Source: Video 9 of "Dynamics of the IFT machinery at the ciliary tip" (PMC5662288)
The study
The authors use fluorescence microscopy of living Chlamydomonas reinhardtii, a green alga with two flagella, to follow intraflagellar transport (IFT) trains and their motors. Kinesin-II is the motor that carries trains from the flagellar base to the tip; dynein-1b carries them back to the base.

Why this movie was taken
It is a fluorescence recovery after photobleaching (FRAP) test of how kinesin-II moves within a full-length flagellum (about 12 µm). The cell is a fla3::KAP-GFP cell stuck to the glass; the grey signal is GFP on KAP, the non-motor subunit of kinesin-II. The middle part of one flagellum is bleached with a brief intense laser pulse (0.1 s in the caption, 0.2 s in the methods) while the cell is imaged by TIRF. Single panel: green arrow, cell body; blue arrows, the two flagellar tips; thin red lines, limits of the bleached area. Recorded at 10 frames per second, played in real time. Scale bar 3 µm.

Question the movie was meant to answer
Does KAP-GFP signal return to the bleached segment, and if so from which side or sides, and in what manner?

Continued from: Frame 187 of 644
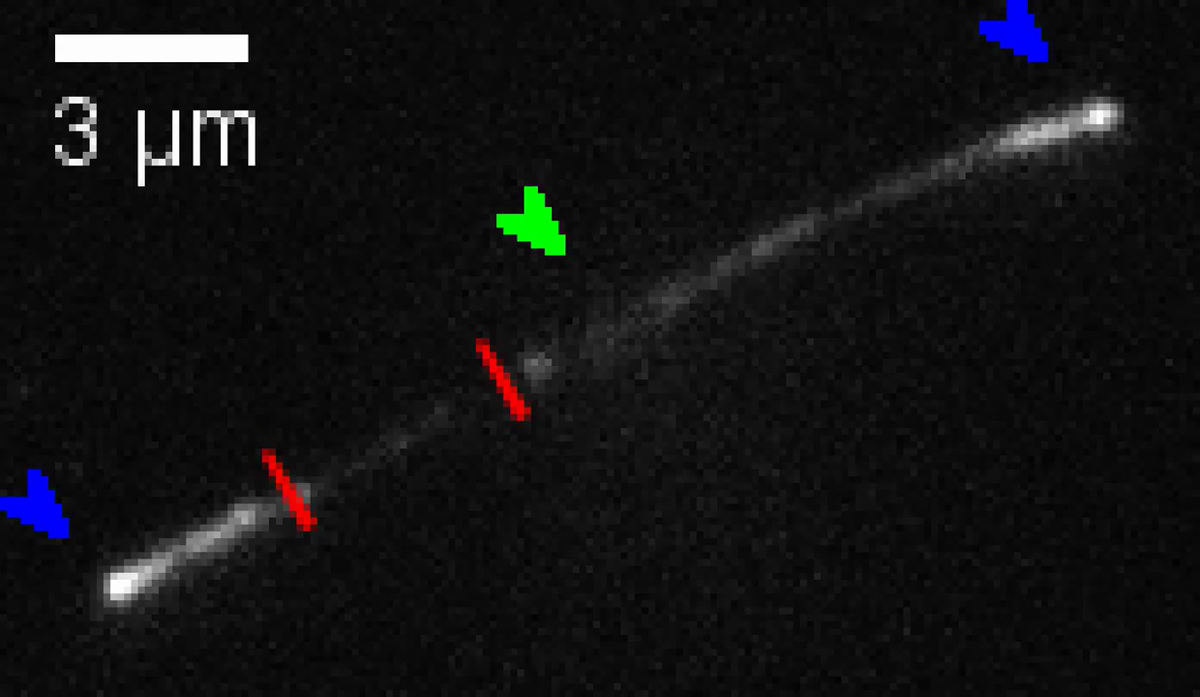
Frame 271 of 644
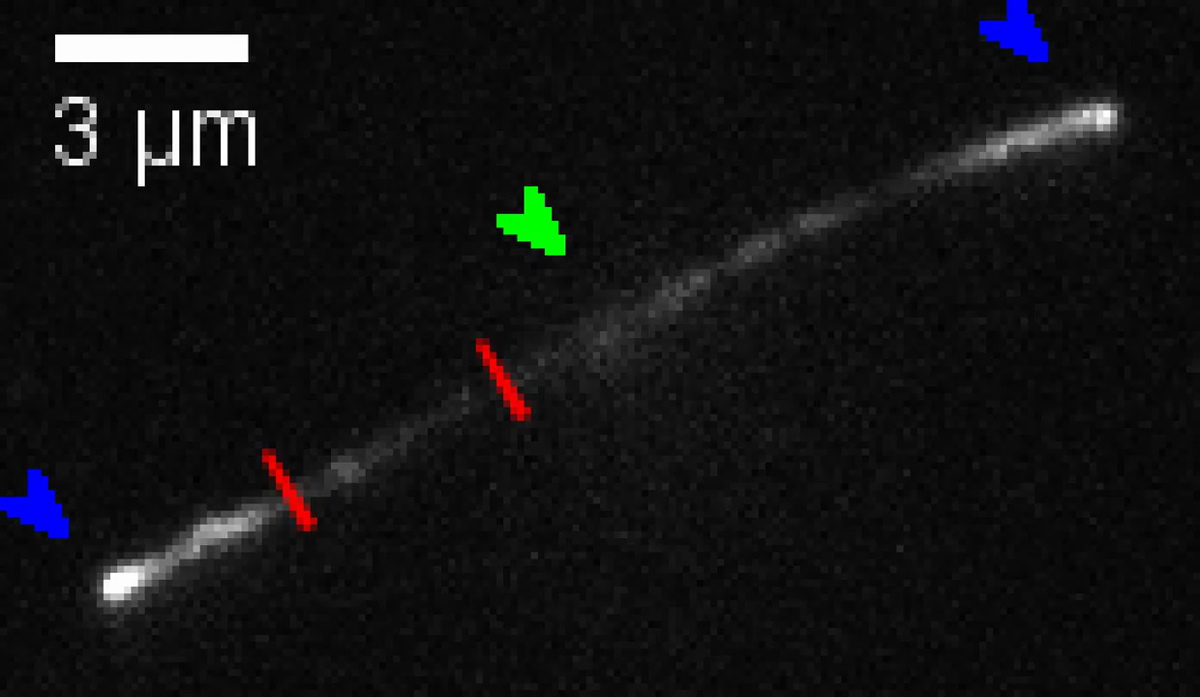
Kinesin-II is now carrying KAP-GFP right across the bleached segment on trains from the base. The spot just outside the proximal border moves in, crosses the roughly 4 µm in even steps at about 2.1 µm/s and joins the distal signal, so this time it was a train about to enter, not just a waiting site. It is clearer than the first trains to enter. A second compact train follows about 2 µm behind and is now about a micrometre short of the distal border.

The tip pool stays bright and looks slightly fuller, as expected if labelled motors are arriving again. The segment as a whole has climbed to about 80% of its pre-bleach signal some 5 s after the pulse. Part of this is not in the trains: the stretches between them have risen well above the bleached level, and are brightest toward the distal border. That would fit motors diffusing baseward from the tip, though faint, blurred trains could add to it. No distinct spot moves baseward, which argues against bright retrograde trains of kinesin-II.

In the unbleached flagellum, the patch nearest the cell body gathers, then spreads tipward, again resembling refilling and departure.

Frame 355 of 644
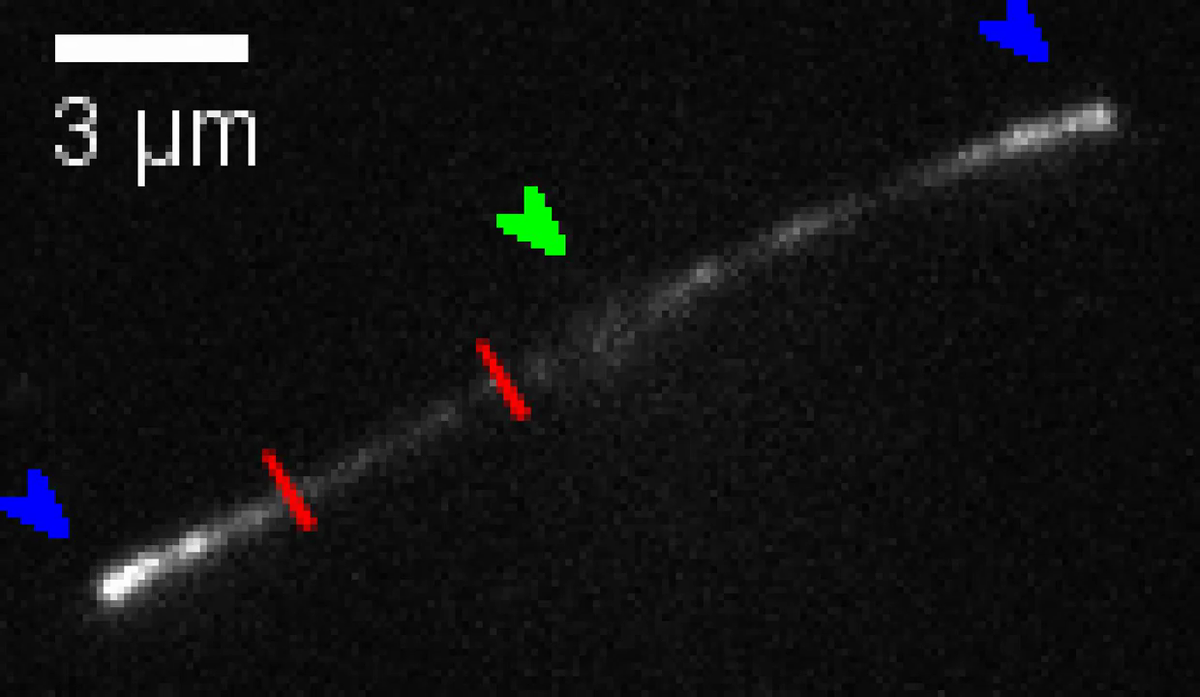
Kinesin-II keeps refilling the bleached segment with successive trains from the base, now with no obvious dark gap between them. The train that was short of the distal border crosses it and blends into the distal shaft. A later KAP-GFP train leaves mid-segment, passes the border and covers about 3 µm at a nearly even pace, ending close behind the tip pool. Another follows about 2 µm behind it, and a newer one occupies the proximal half of the segment. The pool lengthens baseward as earlier arrivals pile into it.

A continuous KAP-GFP signal now links these trains, and over much of the segment it is close to its level between trains before the bleach, rising toward the distal border. The segment is still much dimmer than the distal shaft, but it was so before the pulse; overall it is back to a little over 80%. Brightness near the distal border rises and falls as trains pass rather than advancing baseward as a front. So the resolved refilling is anterograde, while the restored signal between trains is where diffusing motors would show, though blurred trains could also contribute. No distinct spot travels baseward.

The unbleached flagellum's tip pool loses nearly a third of its signal over this time, so a tip pool can shrink without any laser pulse on its own flagellum.

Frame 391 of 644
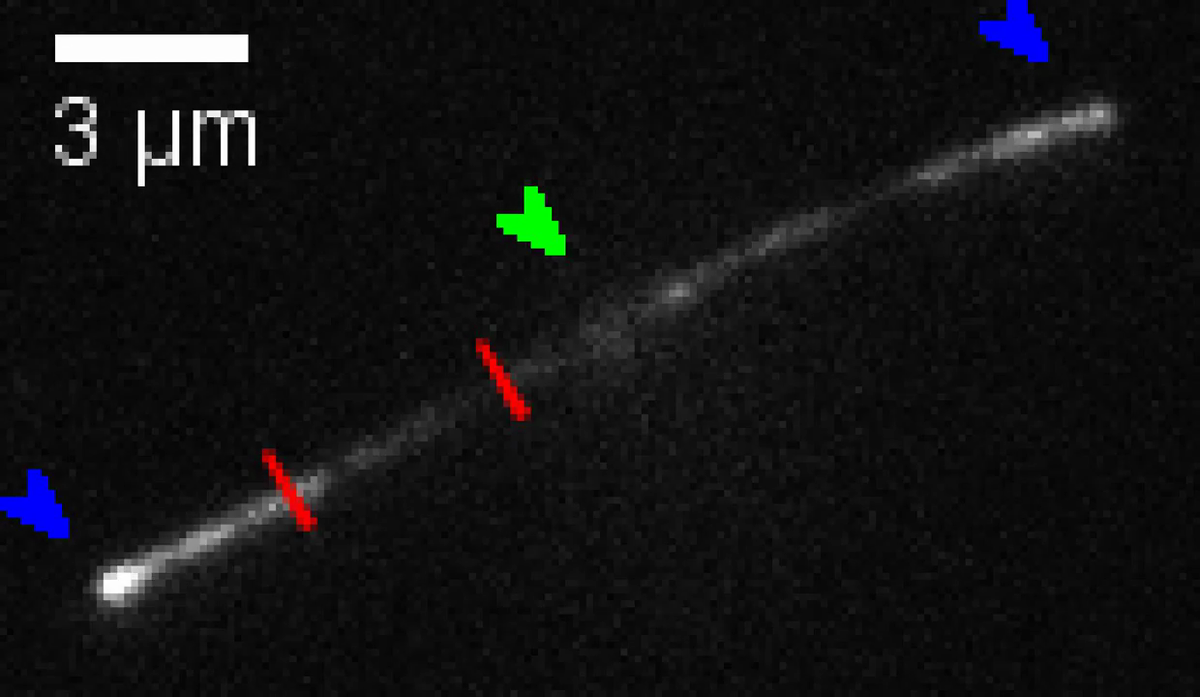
Kinesin-II keeps restoring KAP-GFP to the bleached segment from the base, one train at a time. The train in the proximal half advances about 2.3 µm in nearly even steps, reaching the distal border, while a fainter one follows roughly 1 µm behind. Farther out, the train close behind the tip pool merges into it, and the pool draws back into a compact accumulation with a smoothly tapering shaft signal.

The segment has now recovered to about 90% of its pre-bleach signal, some 9 s after the pulse, and the continuous signal between trains is close to its earlier level over most of the segment, with its old slope: brightest near the distal border and fading toward the base. So kinesin-II in the segment has been almost completely exchanged. The slope would fit motors released at the tip and diffusing baseward, but I wouldn't read it alone as diffusion, since earlier slopes proved to contain blurred trains. No distinct spot travels baseward.

In the unbleached flagellum, the patch nearest the cell body becomes compact again and barely moves, supporting a site that is repeatedly refilled. Its tip pool has faded to roughly 60% of its pre-pulse signal, through turnover, imaging light or a slight lift from the glass.

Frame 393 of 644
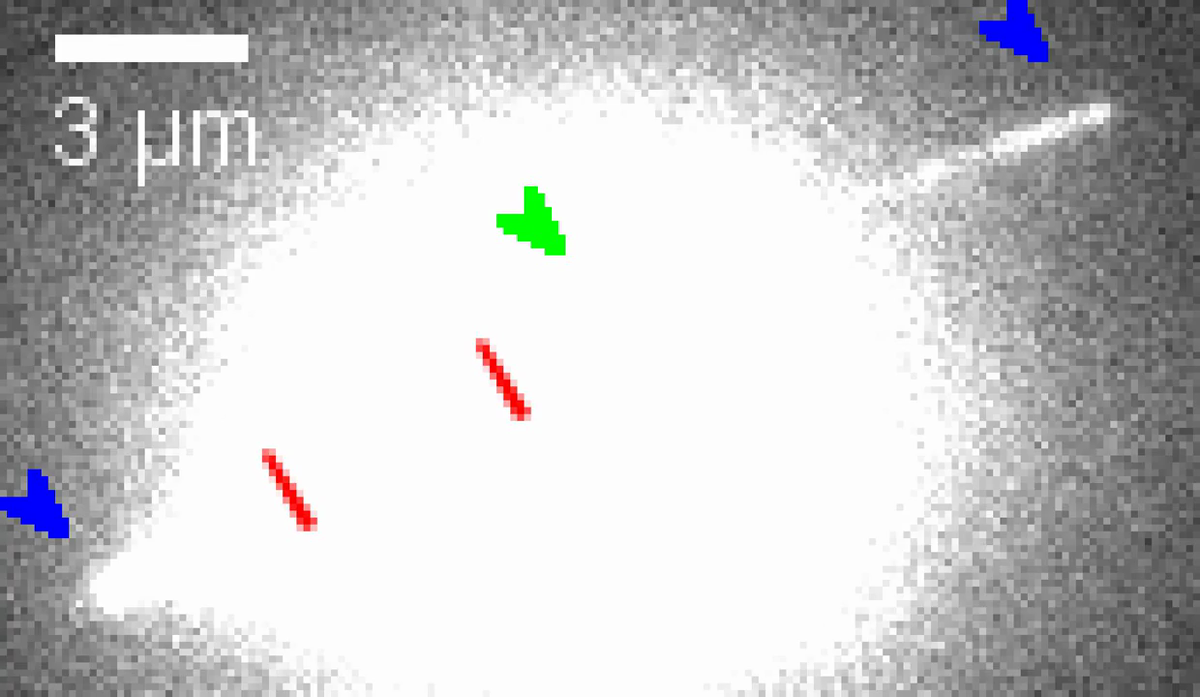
A second bleaching pulse appears to hit the marked flagellum, so GFP on the KAP that trains had brought back into the segment is probably being destroyed again. Those motors would include the train at the distal border and the fainter one behind it. Kinesin-II kept walking after the first pulse, so it presumably does so now, again carrying motors that can't be seen.

The glare over the cell body and segment is probably scattered laser light and cell fluorescence, so it says nothing about where KAP-GFP is or how far bleaching spreads. The unmarked flagellum's distal shaft and tip, and the outline of the marked tip, keep their positions, so the cell remains attached.

If this pulse clears the segment, it gives a second test of both routes: trains from the base should re-enter as spots, and motors diffusing from the well-stocked tip pool as a smooth haze.

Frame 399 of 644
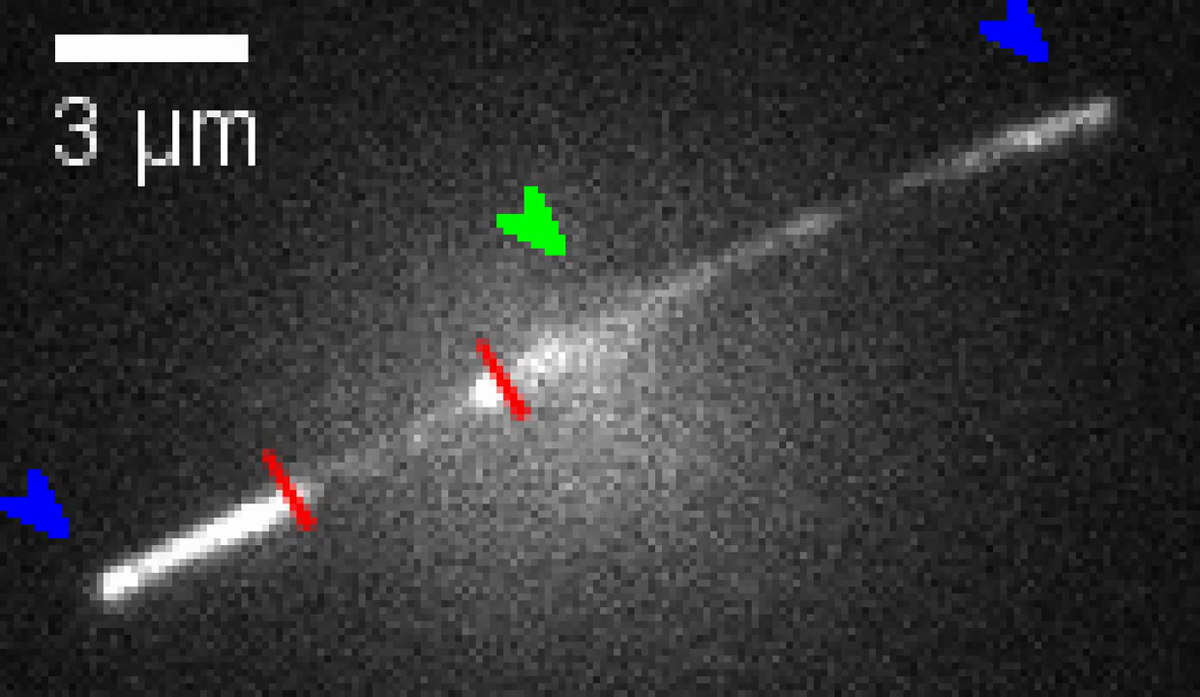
The laser is still partly on, so kinesin-II in both flagella is lit more strongly than usual: the background is about three times its normal level, the cell body glows, and every stretch of KAP-GFP looks brighter than it did before the pulse. Levels here can't be compared with the ordinary frames. Within this frame, the segment is clearly darker than the shaft beyond it, so most of the KAP-GFP that trains had brought back has been destroyed, confirming that this was another bleach. The faint continuous signal still crossing it may be KAP-GFP caught while still being bleached, with haze from the cell body added.

A bright, compact spot sits just inside the proximal border, with a weaker patch behind it. It lies at the edge of the glowing cell body and could be laser light or KAP-GFP that is still bleaching as easily as a train; one exposure can't show whether it moves. 

Beyond the distal border, KAP-GFP looks bright all the way to the tip and falls off steeply at the border. The extra light brings that stretch to the display limit and hides any taper, so the edge is no test of diffusion. The unmarked flagellum keeps its labelled shaft and tip, so bleaching was again local.

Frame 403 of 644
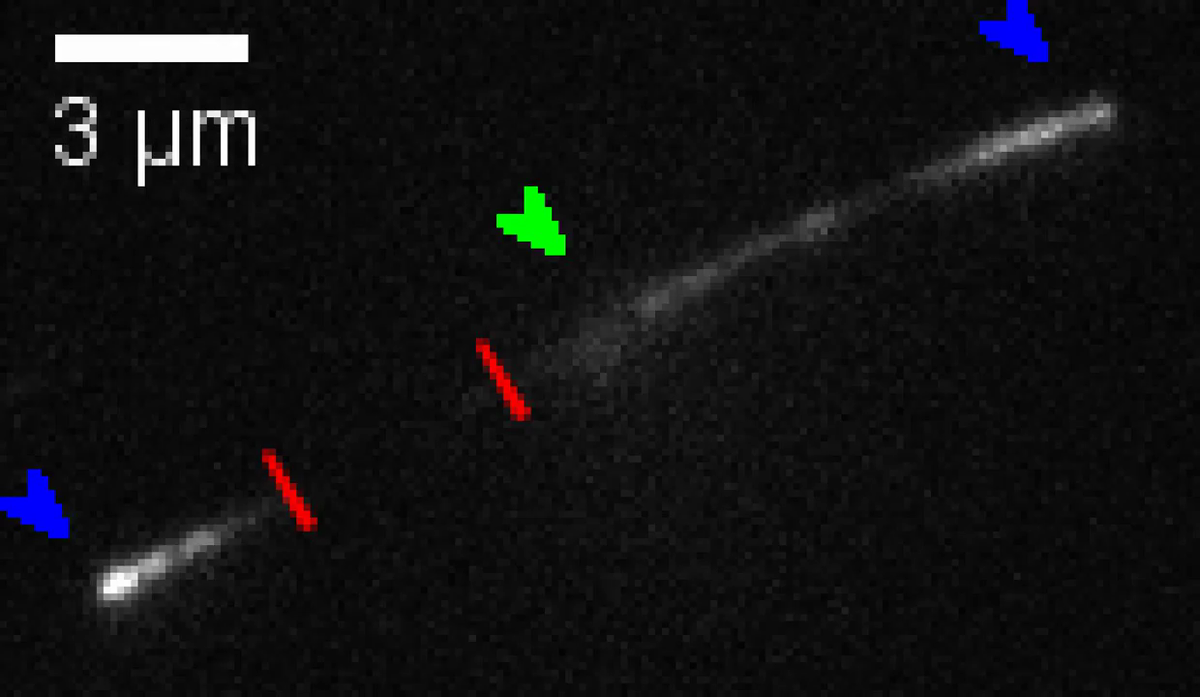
Kinesin-II in the marked segment has now lost its visible GFP again: with the laser off, the whole stretch between the borders is nearly as dark as background, less than a tenth of its level before the pulse. This is the starting point for the second recovery. The compact spot just inside the proximal border is gone. A train moves only about 0.2 µm between these exposures and would still be there, so the spot was laser light or KAP-GFP that has since been bleached.

This pulse cost the flagellum more than its middle. KAP-GFP between the distal border and the tip has dropped by over a quarter, against about a sixth after the first pulse, so the tip pool starts this recovery with fewer fluorescent motors. It is still brightest in the compact pool and tapers through the shaft to the border, much as after the first bleach, so partial bleaching at the edge or early diffusion could explain the slope. Proximally, only weak haze remains near the base, leaving few visible motors ready to enter. The unmarked flagellum keeps its labelled shaft and tip.

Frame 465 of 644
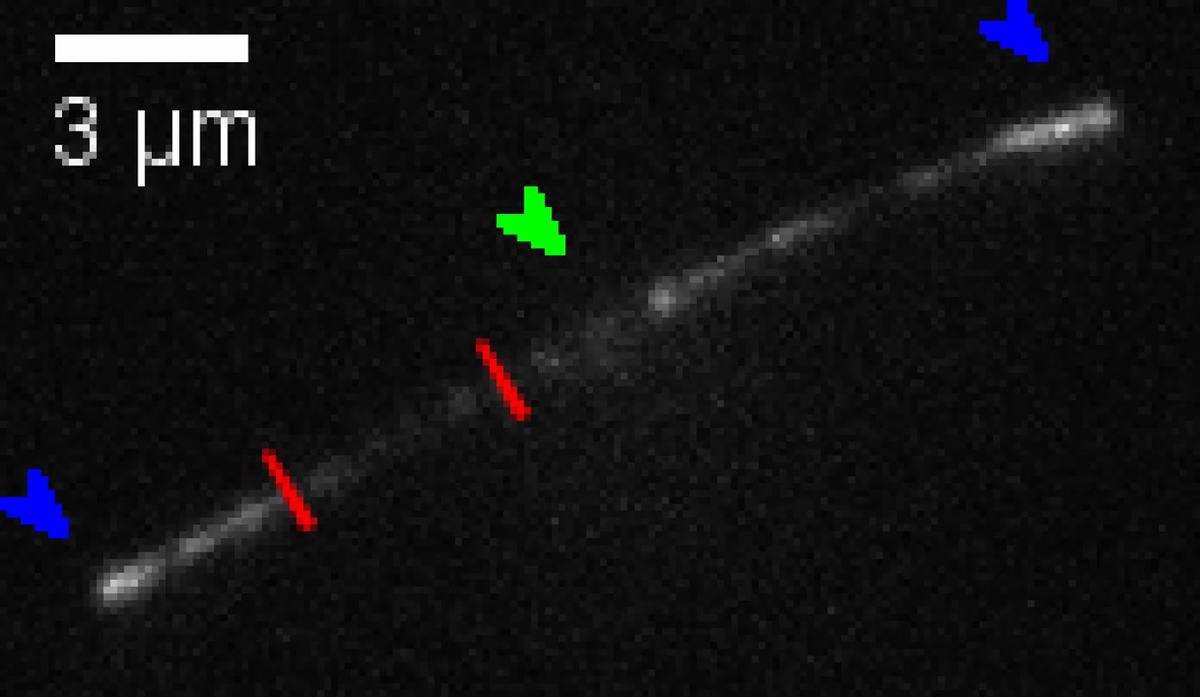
Kinesin-II is refilling the bleached segment a second time, again with faint trains from the base. A weak KAP-GFP spot appears just inside the proximal border, fainter spots then turn up deeper in the segment, and signal reaches past the distal border. By now a thin, broken line spans the segment, with one patch just inside each border. The first labelled trains are dim, probably because the pulse left few fluorescent motors near the base.

The distal side gives better evidence for free return. The tip pool loses about a third of its signal in the 2 s of this interval, while the shaft just outside the border brightens and a smooth haze builds up just inside it. That haze fades baseward over about a micrometre, and it is there in the first 0.8 s, before the first labelled train reaches this stretch. Kinesin-II working only tipward would have emptied it, so released motors are probably diffusing baseward, though photobleaching may add to the tip's dimming.

Early on, a weak brightening also seems to shift from near the tip about 1 µm baseward in under half a second, then stalls on the shaft. It could be a cluster of motors leaving the tip, but it barely exceeds the noise and cannot be followed into the segment, so unresolved retrograde trains aren't excluded.

In the unbleached flagellum, the patch nearest the cell body disperses and re-forms at its usual site.

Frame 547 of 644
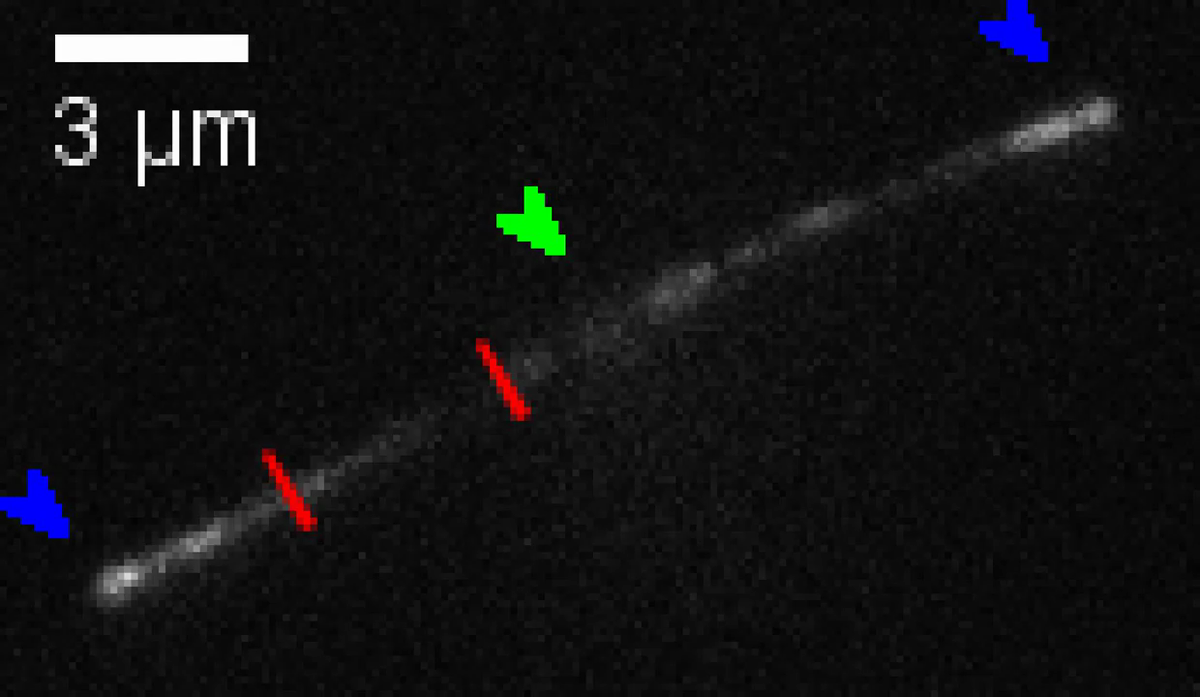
Kinesin-II continues the second recovery from the base with anterograde trains. The faint patch just inside the proximal border crosses the segment as a small group of KAP-GFP spots, at a fairly even 1.7–1.9 µm/s, and reaches the distal border. A compact later train follows the same path. The trains are still dim, yet the segment as a whole has regained about 70% of its original signal some 5 s after the pulse.

Beyond the segment, a brighter patch moves tipward from near the border and blends into the shaft, so part of the distal signal is train-bound. Yet this patch outshines the trains that could have supplied it, which suggests that it overlaps, or perhaps picks up, unbleached motors already there.

A continuous signal now fills the segment's distal half and fades baseward, as diffusion predicts. It was lower and flatter between trains earlier in this interval and rose most near the distal border, as motors coming from the tip side would make it, though passing trains may also contribute. No distinct spot moves baseward.

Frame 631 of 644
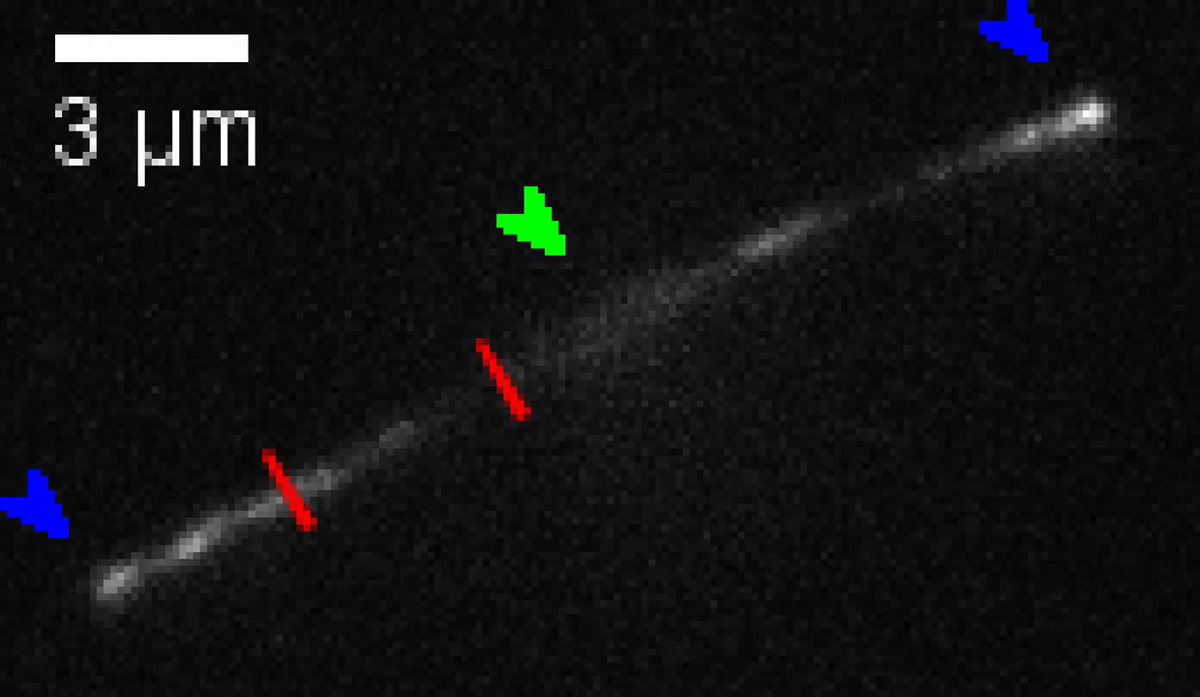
Kinesin-II is still restoring KAP-GFP to the bleached segment, which is now linked from border to border and has regained over 80% of its original signal. Faint trains from the base pass through it and merge into the distal shaft. Two patches sit in its distal half now, while the stretch just inside the proximal border stays dimmest. That baseward fade was present before any bleach, so it is probably the segment's normal state and not unfinished recovery. It would arise if free motors spread from the tip, though the flagellum lying farther from the glass near the base would add to it.

The marked tip pool stays bright at first, then dims and lengthens baseward as KAP-GFP spreads more evenly along the shaft to the distal border. Because trains keep arriving, this loss suggests that kinesin-II detaches at the tip and diffuses back. It repeats what followed the pulse, although photobleaching and overlapping trains could still contribute, and no distinct spot travels baseward.

The unbleached flagellum's tip pool becomes compact and bright as trains arrive, so general photobleaching alone is a poor explanation for the marked tip's dimming. Overall, the clearest recovery is by discrete trains from the base; diffuse return from the tip is likely but less directly shown.

